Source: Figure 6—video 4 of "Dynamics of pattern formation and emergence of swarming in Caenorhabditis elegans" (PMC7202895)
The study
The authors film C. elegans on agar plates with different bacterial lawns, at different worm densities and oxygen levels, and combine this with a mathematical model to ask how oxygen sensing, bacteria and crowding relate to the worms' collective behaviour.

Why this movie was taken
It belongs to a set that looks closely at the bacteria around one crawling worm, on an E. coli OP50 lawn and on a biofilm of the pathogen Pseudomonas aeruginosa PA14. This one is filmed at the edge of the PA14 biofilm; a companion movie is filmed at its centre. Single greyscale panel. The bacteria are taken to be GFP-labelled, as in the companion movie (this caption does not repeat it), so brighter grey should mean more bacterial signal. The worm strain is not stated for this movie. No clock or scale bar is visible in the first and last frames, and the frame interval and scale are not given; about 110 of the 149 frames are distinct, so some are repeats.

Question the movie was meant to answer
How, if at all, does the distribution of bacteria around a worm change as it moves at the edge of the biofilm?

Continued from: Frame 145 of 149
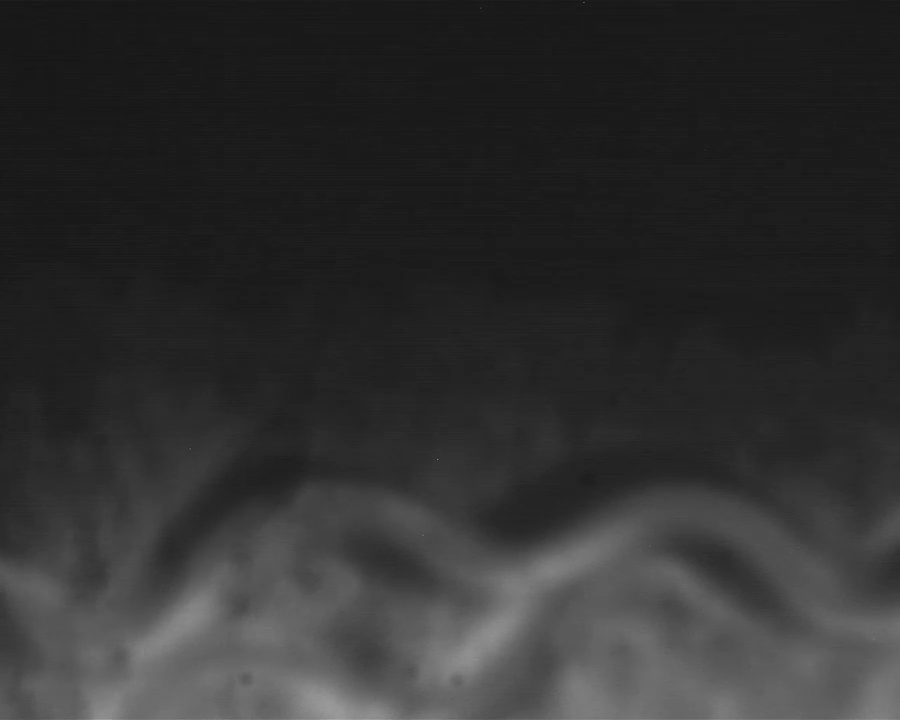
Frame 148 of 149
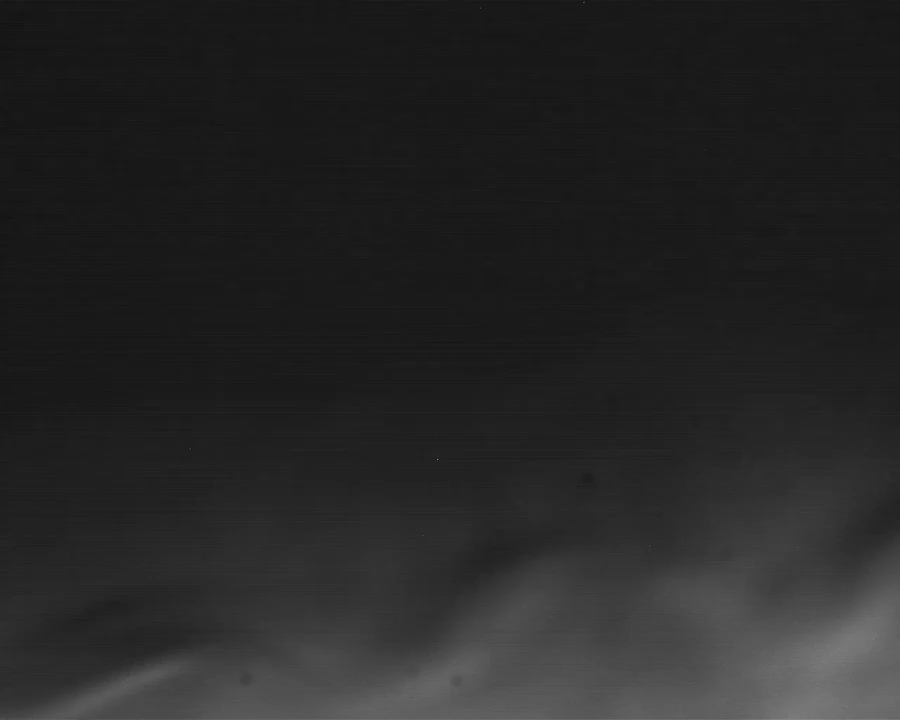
The bacteria have probably not rearranged here. The relief left by the worm holds, then blurs and is replaced by another stretch of margin as the plate is moved again, probably to follow the departed worm. The fixed specks stay put while everything biological shifts, so the loss of ridges and fine fringe is not levelling, swimming or growth.

The newly seen margin carries a thin bright ridge beside a dark strip, and further dark strips bordered by denser bacteria on their biofilm side. They resemble the agar-side pockets of the last track, but smearing prevents a test of the alternating rule. A blurred worm flank could also make the thin ridge; no body can be identified.

Overall, the movie supports a local answer: a worm at this edge draws PA14 into its meniscus and leaves ridges and depleted strips, while bacteria farther away stay in place. How long these last, and whether they change local oxygen, was not measured.

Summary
The worm propels itself by passing body bends tailward against the biofilm and its water film. The body follows nearly one sinuous path, but with measurable rearward slip: in frames 110–118 the bends slid back about one sixth as far as the head advanced. The bacteria largely stay where they are, except beside the body, where the meniscus gathers them and the slipping body displaces them.

The frame interval is unknown, so times are frame numbers. Between frames 1 and 40 the worm left dense PA14 for the thin fringe and turned along the margin. By 60 it had reversed, turned again and cut through an older ridge, and by about 80 it had left the field. As its tail passed, the bright rims closed into a ridge flanked by darker strips, which persisted to 96. The plate was then moved (97). A worm, almost certainly the same one, crawled along the margin from 101 and made a second, similar track, complete by 145. The plate moved again at 147–148. Older bands, present from frame 1, are probably earlier tracks.

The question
The movie answers the question partly. Bacteria do redistribute around a worm at the edge, but locally: a thin rim collects along the body, strongest where the biofilm supplies cells, then merges behind the tail into a ridge beside depleted strips. Frames 40–86 and 106–145 show this forming twice; 86–96 shows it outlasting the worm. In each track, signal gained and lost nearly cancel, which fits cells moved a short way sideways. A faint smear also stays on nearly bare agar after the head retracts (45–60). No dense front builds ahead of the head, and distant patches stay in place.

The companion movie at the biofilm centre shows the same kind of relief but weaker: its strongest gains are about 25–30% and losses about 20%, against about 50–70% and 30–40% here. This is one recording each, so the difference is only suggestive.

Brightness could partly reflect film thickness or light bent by its curved surface, and the GFP label is assumed. With one or two worms, no scale and no oxygen measurement, the movie cannot give absolute amounts or show effects on oxygen.

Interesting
1. Dark pockets alternate sides along the second track, each on the slope facing the worm's travel (118–145), while the body slips rearward. The companion movies at the biofilm centre and on OP50 show the same alternation, so the pattern is fairly secure; slip as its cause is moderately supported. Tracking beads in the biofilm during forward and backward crawling would test it: reversal should switch the sides.

2. Ridges and pockets do not visibly relax after the worm leaves (86–96), so worms write structure into their food, and a later pass can overwrite it, as when the worm cut through the older ridge (48–60). Short-term persistence is fairly certain, but PA14's matrix is not shown to be the cause, because gaps left on OP50 do not refill within that movie either. Compare relaxation on wild-type PA14, a mutant lacking Pel (PA14's main matrix polysaccharide, PMC3029257) and OP50 over one timed interval.

3. The worm repeatedly turns back from the fringe, once after reversing (40–60, 103–125). It may sense falling food or rising oxygen, or follow old grooves, though one outward swing left an older ridge. Confidence in edge-following is moderate; the cue is unknown. Test oxygen-sensing mutants, clamped oxygen, and margins with and without tracks.

